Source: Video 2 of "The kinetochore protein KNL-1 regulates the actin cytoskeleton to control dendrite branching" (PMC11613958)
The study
The authors examine what KNL-1, known for its role in chromosome-microtubule attachment during cell division, does in the PVD, a highly branched mechanosensory neuron of the worm, by degrading, overexpressing or relocating it.

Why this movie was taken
It belongs to an assay in which KNL-1 is forced to the plasma membrane of PVD by a myristoylation motif (MYR::KNL-1::TagBFP). The caption calls this movie "control", probably a copying error, since Video 1 is the MYR::TagBFP control. Late L2 larva, anaesthetised in levamisole. One panel: the PVD cell body region, with mNeonGreen::PH marking the plasma membrane, apparently in false colour for intensity (dark/purple low, white high; not explained in the paper). Actin and KNL-1 are not shown. Spinning disk confocal, maximum projection of 5 planes 0.75 µm apart (the methods say seven), 1 frame per min, 61 frames, 1 h. Scale bar 5 µm.

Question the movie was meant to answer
How do the shape and outline of the PVD membrane behave over time when KNL-1 is tethered to it?

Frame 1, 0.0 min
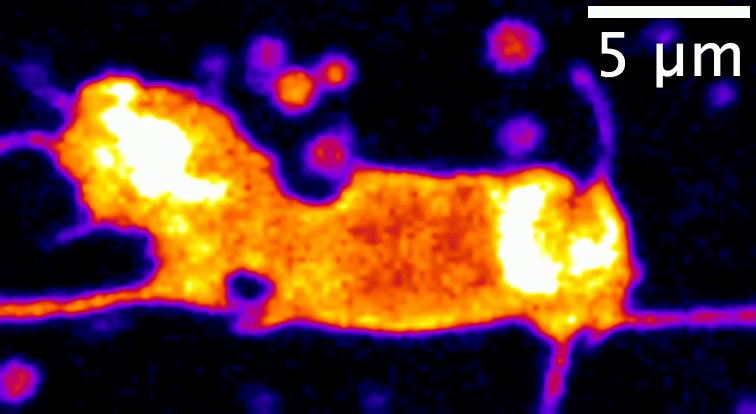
PVD is a mechanosensory neuron whose cell body sends an axon ventrally and primary dendrites along the body [PMC8989329]; in late L2 these begin the side branching that builds its later arbor. In PVD dendrites, filopodia depend on actin regulators such as the WAVE complex and Ena/VASP [PMC8290545]. KNL-1, best known for linking chromosomes to microtubules in mitosis, is here anchored to PVD's inner membrane face by myristoylation, testing whether its presence there changes how the surface behaves. The PH domain, which usually binds PI(4,5)P2, reports only the membrane; any actin change must be inferred.

The cell body is already irregular: about 18 µm long, pinched into two lobes by a deep notch, with a small gap enclosed by membrane along its lower edge. Neurites leave both ends, the process below may be the axon, and a thinner side process runs out of the field from the far lobe. On the end face, a thin, curved, filopodium-like protrusion of about 3.5 µm rises beside a small cup-like indentation. The strongest PH signal, near both ends, probably reflects folded or internal membrane; the dimmer middle may overlie the nucleus. The control cell (Video 1) has the same bright and dim zones but a compact, smooth body less than half this area. The separate round bodies, present in the control too, may be gut granules or membrane fragments. One frame cannot show whether these contours are stable.

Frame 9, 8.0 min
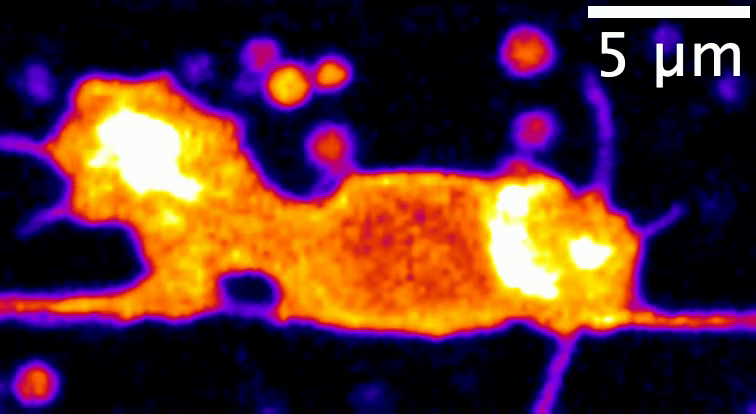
PVD's cell body is actively remodelling its edge while keeping its overall plan: the two lobes, the main neurites, the far lobe's side process and the curved protrusion all persist. At 5 min the end face below that protrusion forms a small nub, which within a minute is a thin spike about 1.5 µm long. On the opposite lobe, a short spike shrinks away by 4-5 min and is back by 7-8 min. Thin processes also cross the mouth of the notch: the lobe wall puts one out toward the round bodies only at 4 min, while the opposite lip raises a faint filament at 3-4 min, with a similar strand above the notch body until 6 min. Such growth and retraction within minutes resembles filopodia driven by actin assembly and disassembly, though actin is not visible here.

The membrane-enclosed gap widens from roughly 1.2 to 1.8 µm, leaving only a thin strand along its outer side, so the surface is probably drawing back around it. The cup-like indentation flattens. The round body in the notch seems joined to the cell by a short stalk, but projection overlap could create that link. From about 6-8 min another nub rises on the upper margin near the end face, under a round body. The control cell body stays smooth over the same minutes, which points toward an effect of tethered KNL-1, though only one cell is compared.

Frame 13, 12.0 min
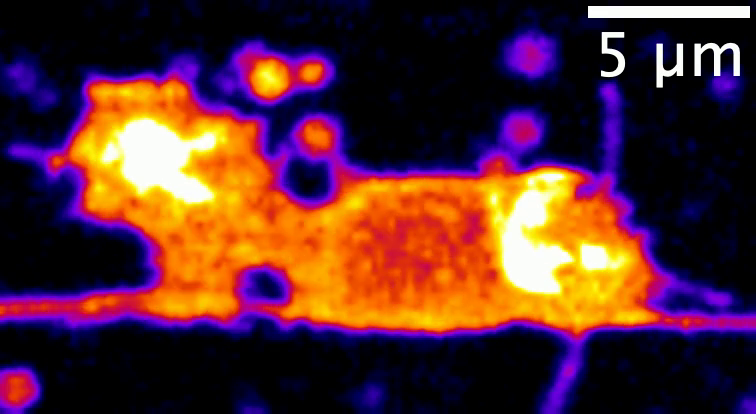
PVD keeps turning over fine membrane protrusions, and one now bridges part of the notch. Its lobe-side wall puts out a small point at 9 min that sharpens by 10 min, then a thin filament appears deeper in the notch at 11 min. By 12 min that filament seems to meet the neighbouring round body, which also touches the opposite lip, enclosing a gap about 1.3 µm wide. Such arching protrusions could be how the enclosed gaps form, though projection could fake the contacts. The body's earlier stalk is gone by 10 min, so that link was transient.

The far lobe's side process, which ran out of the field until about 8 min, fades at its outer end at 9 min and shortens to 1-1.5 µm by 11 min, then regains nearly 2 µm at 12 min with a small bead at its base. It is therefore no more fixed than the spikes, unless it tilted out of focus. The end-face spike retracts within about two minutes and a new process appears nearer the neurite base at 11-12 min; the far lobe's lower spike shrinks away, while a short protrusion below the cell shows only at 11 min. The older gap narrows to about 1 µm, then partly reopens, so it fluctuates rather than steadily drawing back as I suggested. Rapid turnover beside the persistent curved protrusion suggests locally differing stability, perhaps from actin.

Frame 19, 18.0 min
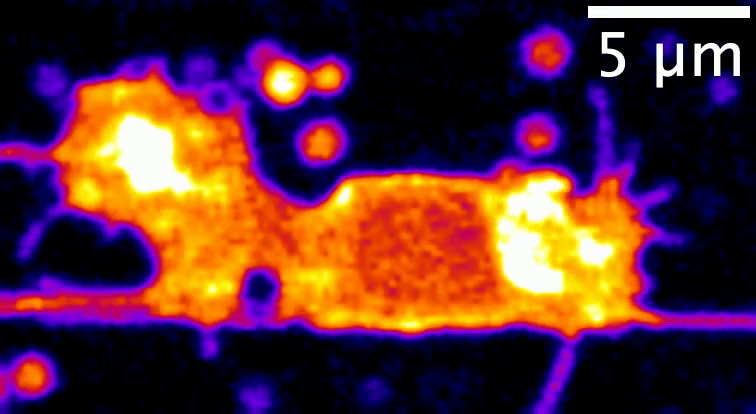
PVD re-extends and thickens its far-lobe side process while finer protrusions keep turning over. That process, cut back to less than 2 µm at 11-13 min, lengthens and brightens from 14 min and leaves the field again by 16 min, while the small bright bead near its base appears farther out. Membrane is probably being added along it, perhaps over an actin core, though whether it becomes a dendritic branch is unknown. Beside it, a filopodium-like process extends to nearly 3 µm by 15 min, then partly shortens; a spike between this lobe and the neurite lasts only about a minute.

On the opposite end, the process near the neurite base reaches about 3.5 µm at 13 min with a sharply bent tip, then shortens from 14 min to a stub by 17 min. Others replace it from 14 min at new sites, and several short spikes stand there at 18 min, alongside the persistent curved protrusion, now about 2.7 µm. Protrusive activity is therefore widespread.

The notch bridge gives way at 15-16 min and the notch wall smooths, so arches can reopen rather than seal. Another arch encloses a small gap along the lobe's outer edge at 15-16 min and then flattens. The older gap narrows but persists.

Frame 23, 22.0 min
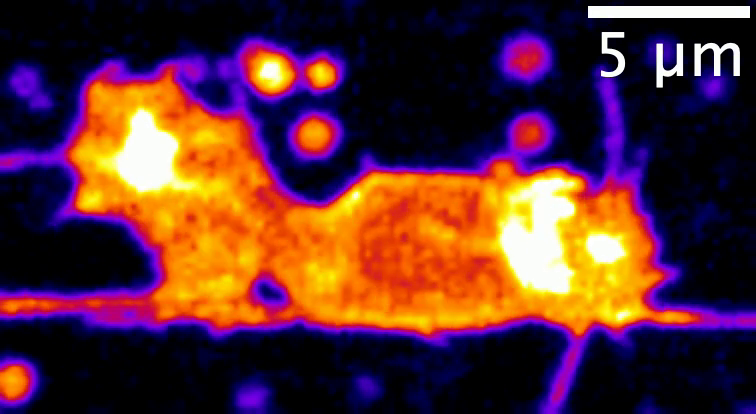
PVD is withdrawing most of its short spikes while keeping and extending one long protrusion, so protrusion stability still differs between neighbouring patches of membrane. On the end face, one spike of more than 1 µm is gone by 19 min and the other shrinks to a nub by 20 min. The far lobe's lower filopodium also retracts to a stub by 22 min. Meanwhile the curved protrusion lengthens from about 2.7 to at least 3.5 µm by 20 min, and a small spike beside its base grows at 21 min, then thins. Perhaps its actin core is better supported, but actin is unseen.

The older gap flattens and shrinks to about 0.7 µm, and its thin outer strand gives way to a thicker rim, as if cell body membrane were closing in around it; it has reopened before. Along the far lobe's outer edge, the tiny enclosed gap opens into a concavity between two points. The far lobe's side process persists but looks thinner and dimmer, which weakens my suggestion that it was steadily gaining membrane, unless it tilted out of focus.

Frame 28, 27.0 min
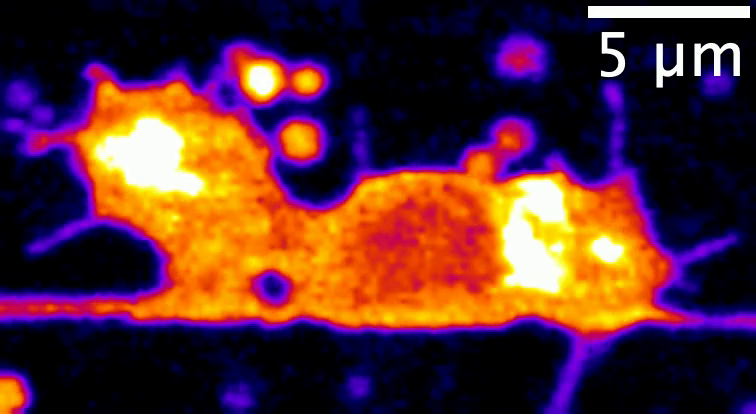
PVD enters a new round of protrusion after the earlier withdrawal, mostly at new sites. A spike on the far lobe's underside appears at 25 min and reaches about 2.4 µm by 27 min, after the lower filopodium there had gone by 24 min. On the end face, a faint process extends at 26 min, and a 2 µm spike points at a different angle at 27 min, so it either pivoted or was replaced. A thin process also rises from the notch lip, while one below the cell lasts only from 23 to 24 min. The lobe's notch-side wall pushes out to the round body in the notch at 25 min and stays against it.

The far lobe's side process forks, then shortens into a thicker stub of about 1.7 µm, so it has not become a stable branch. The curved protrusion persists but thins and shortens slightly. Bright PH-marked membrane reaches toward the stub's base at 25-26 min, perhaps receiving or supplying membrane. On the upper margin near the end face, the nub seen since about 7 min is now a rounded knob that touches a neighbouring body. It may be a bleb, or a separate round body emerging from behind the cell body. The old gap rounds up again to about 1 µm, so it was not closing.

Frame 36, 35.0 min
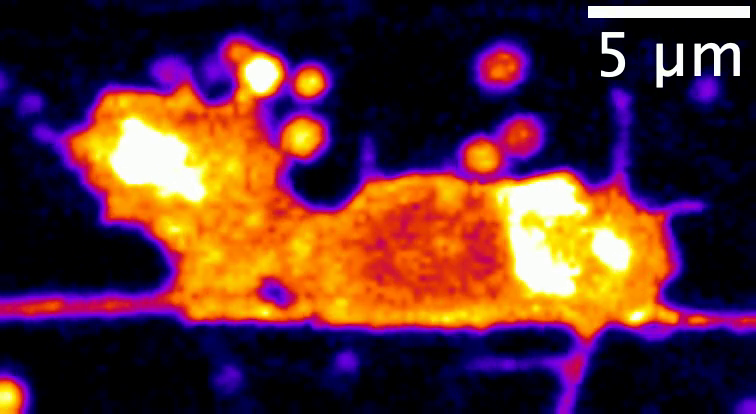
PVD keeps turning over protrusions at the cell body, and a neurite shaft now does the same: the lower neurite, perhaps the axon, has a side filopodium about 2 µm long at 34 min and 3 µm at 35 min, absent at 32 min, with a swelling at its base. In PVD dendrites, swellings that need the WAVE complex precede filopodia [PMC8290545], so a similar step is possible here. This need not reflect KNL-1, because a neurite in the control also reshapes a short side process.

The far lobe's underside spike gains a bulbous tip at 28 min, then withdraws, mostly within two minutes, and is gone by 34 min. The side process thins to a thread while the membrane at its base pushes out into a broad cone, perhaps as cortical actin spreads there. The lobe's notch-side edge bulges at 34 min and by 35 min joins the bright round body it had been touching. On the end face the 2 µm spike retracts as a hooked one forms higher up, which favours replacement over pivoting; the curved protrusion persists.

The knob near the end face rounds up on a narrower base, and a thin dark line shows beneath it at 31 and 34 min. It is not retracting, so it may be budding, or be a separate body moving clear. The old gap narrows again.

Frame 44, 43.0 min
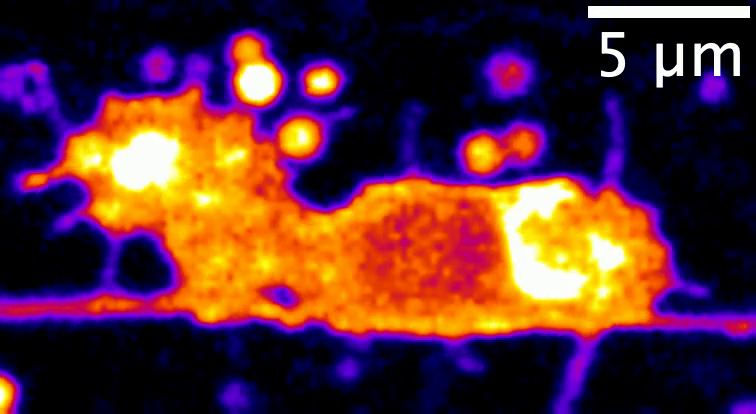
PVD arches membrane between its cell body and its own neurites at two places. Below the main body, the lower neurite's side filopodium shortens at 36 min, then a process from the cell body reaches toward it at 37 min; the two appear to join as a bridge about 3.5 µm long at 38-40 min. It parts at the neurite end by 41 min and shrinks back toward the cell body by 43 min, so it did not become a stable branch. Under the far lobe, two short spikes sprout by 38 min; one reaches about 2 µm and by 40 min seems to touch the other neurite, enclosing a gap about 1.6 µm wide that persists at 43 min. This supports arching protrusions as one source of enclosed gaps, though contact is not fusion.

The same lobe's broad cone flattens by 38-39 min, then sends out a finger that grows and brightens to about 1.5 µm by 43 min, while a thin process nearby reaches a faint looped membrane structure. The notch-lip spike is replaced farther along, and the curved protrusion persists at about 2.7 µm.

The lobe edge and the notch's round body part and meet repeatedly, so that contact is unstable. The knob near the end face shows a clear gap beneath it by 42 min. Internal PH-marked membrane looks more compact, with scattered puncta, perhaps vesicles, though general fading could shrink it too.

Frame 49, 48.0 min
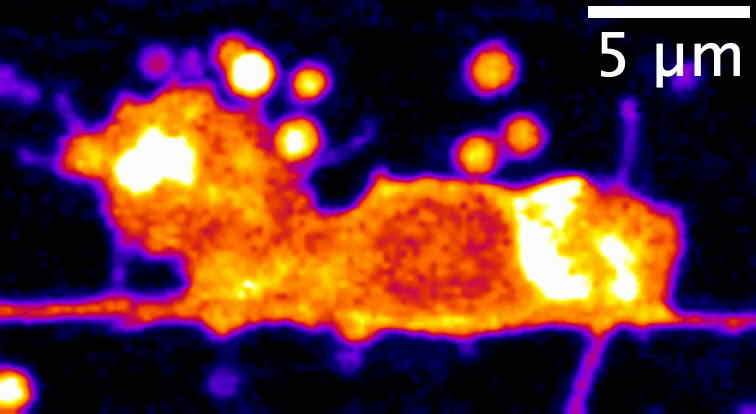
PVD finally loses its longest-lived enclosed gap. After more than 40 minutes of widening and narrowing, the gap stretches toward the cell's lower edge at 44 min and is gone at 45 min, with bright membrane and a small bump left nearby. It stays absent through 48 min, so this is probably more than another fluctuation, though membrane filling it and opening of its outer rim are both possible.

The newer arch between lobe and neurite persists as a filament, but its gap flattens from about 1.8 to 0.9 µm high as the lobe edge advances. A process crosses it at 44 min and faint membrane nearly fills it at 47 min before it clears.

The lobe's finger shrinks from 44 min to a blunt cone with a faint thread, and the end-face spikes are withdrawn. A roughly 2 µm spike under the cell lasts only from 44 to 46 min. On the notch side of the lobe, a short filopodium at 43-44 min disappears and another of about 2.5 µm stands there at 48 min, so protrusion is shifting rather than stopping. The curved protrusion survives, its tip bending sideways toward a neighbouring body at 46 min and straightening by 48 min: its base is stable, its tip still exploratory.

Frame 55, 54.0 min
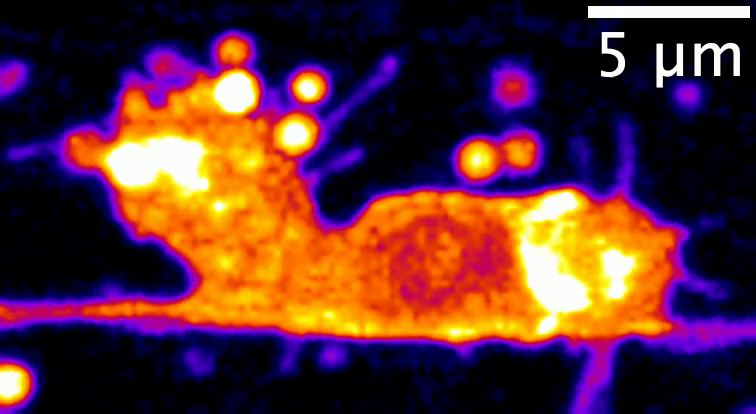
PVD dismantles the arch between its lobe and its neurite while building longer filopodia on the notch side of the same lobe. The bridging filament lets go by 50 min; a hooked finger curls beneath the lobe at 51 min, then withdraws, leaving a smooth, open concavity by 53 min. That arch therefore reopened rather than being filled in.

In the notch, the filopodium already present at 48 min extends to about 3.5 µm along a sharp bend by 51 min, perhaps deflected by an unlabelled neighbour. A second appears beside it at 52 min and reaches nearly 3 µm as the first shortens to less than 2 µm, so neighbouring protrusions are controlled separately, probably by local actin assembly.

The long end-face protrusion persists but shortens to about 2 µm, and gains a thin companion at 53-54 min, while brief spikes come and go nearby. It is therefore long-lived rather than fixed in length. The long-lived gap stays absent and the lower edge smooths, supporting its real loss. The far lobe's cone rounds into a knob about 1.3 µm wide, then bears a fine thread.

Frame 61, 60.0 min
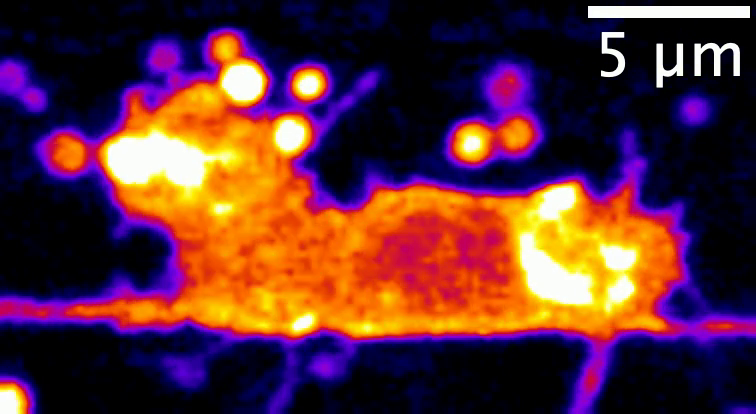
PVD is still reshaping its cortex at the end of the hour, partly refilling its notch. The shorter notch filopodium shrinks by 57 min while its longer neighbour persists to 60 min. A thin one about 2 µm high rises from the opposite lip by 56 min, then collapses to a stub within a minute. Cell body membrane then advances across the notch floor, traps a gap of about 0.5 µm at 59 min and obliterates it by 60 min, so small gaps can be lost by infilling as well as reopening.

The far lobe's knob, about 1.3 µm wide, broadens its neck at 55-56 min, then narrows it to about 0.6 µm by 60 min, as if budding, though separation is not shown. The older knob near the end face now stands about 0.9 µm clear of the cell, but it has brightened like the other round bodies, including one far below the cell, so it need not be a piece of PVD. Under the cell, a process lengthens from 55 min and persists, beside PH-rich membrane that compacts to a spot, perhaps a membrane reserve. A new arch links the end face to its neurite by 59-60 min.

Throughout, main neurites persist while the surface remodels, and the curved protrusion, though still there, is now under 2 µm. The control cell body stays compact and almost free of spikes for its hour, which favours an effect of KNL-1 at the membrane, but one cell on each side cannot prove it.

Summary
PVD keeps its basic architecture for the whole hour while continually remodelling the membrane over its cell body. The two lobes and main neurites persist, as does one curved protrusion on the end face, though it shortens from about 3.5 µm to under 2 µm. Around them, filopodium-like spikes mostly grow and retract within minutes, usually reaching 1-3.5 µm. Many are withdrawn by 22 min, new ones appear at other sites by 27 min, and longer ones rise in the notch at 48-54 min. The far lobe's side process, present from the start, shortens at 9-11 min, regrows by 16 min and dwindles after 25 min, so it does not become a stable branch.

Some protrusions arch to another surface and enclose gaps, which reopen (about 15 and 50 min) or fill in (59-60 min). At 38-40 min processes from the cell body and the lower neurite appear to join as a bridge, then part. One gap present from the start fluctuates until it is lost at 45 min. Late on, the far lobe's edge rounds into a knob on a narrowing neck. In PVD dendrites, filopodia need actin regulators [PMC8290545]; actin probably drives these changes too, but is not shown.

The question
With KNL-1 tethered, PVD's outline is irregular and restless: it sprouts and withdraws protrusions, encloses and loses gaps, and forms knobs, without losing its overall polarity or main neurites. Comparing 0, 18, 27, 48 and 60 min shows this best, with 38-50 min for the bridges and the lost gap.

The control cell in Video 1 behaves very differently. Its cell body stays compact and smooth, with about 40 µm² of projected area against about 105 µm² here. An automatic count finds 0.1 thin processes at the cell body per frame, against 2.7 here. The control is not inert: a short side process on its neurite keeps changing shape.

The answer is still partial. The contrast supports an effect of membrane KNL-1 on the cell body surface and suggests that "control" in this caption is an error. But it rests on one cell each, under levamisole, with KNL-1 and actin not visible. Several cells scored identically, with an actin marker, are needed.

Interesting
First, PVD may shed membrane-bound bodies. The far lobe's knob is about 1.3 µm wide on a 0.6 µm neck by 60 min. Near the end face, a nub seen from 6-8 min becomes a knob by 27 min, shows a gap beneath it by 42 min and stands 0.9 µm clear by 60 min. The second could instead be a granule sliding out from behind the cell body, since it brightens as unattached bodies do. Exophers are usually larger, several microns across, and the touch neuron type peaks in adults [PMC10023159], so blebbing fits better. Confidence is moderate for budding of the first, low for release; full-depth imaging with a cytosolic marker and photobleaching would test continuity.

Second, the round bodies brighten steadily for the whole hour while the cell body fades slightly. One far from the cell body more than doubles, and so does one in the control. This argues against PH-marked membrane transferred from this cell body. Gut granules do fluoresce in the GFP channel and respond to blue light, though the known response is a brief flash [PMC12610399]. Confidence is high for the brightening, low for identity; imaging unlabelled worms under the same light would identify autofluorescence.

Third, the curved protrusion outlasts neighbours on the same end face, suggesting a locally stabilised core or an anchored base, even as it loses about half its length. Confidence is high for persistence, low for cause. Imaging actin and microtubule markers together, then following it into L3, would test this and show whether it becomes a dendrite.

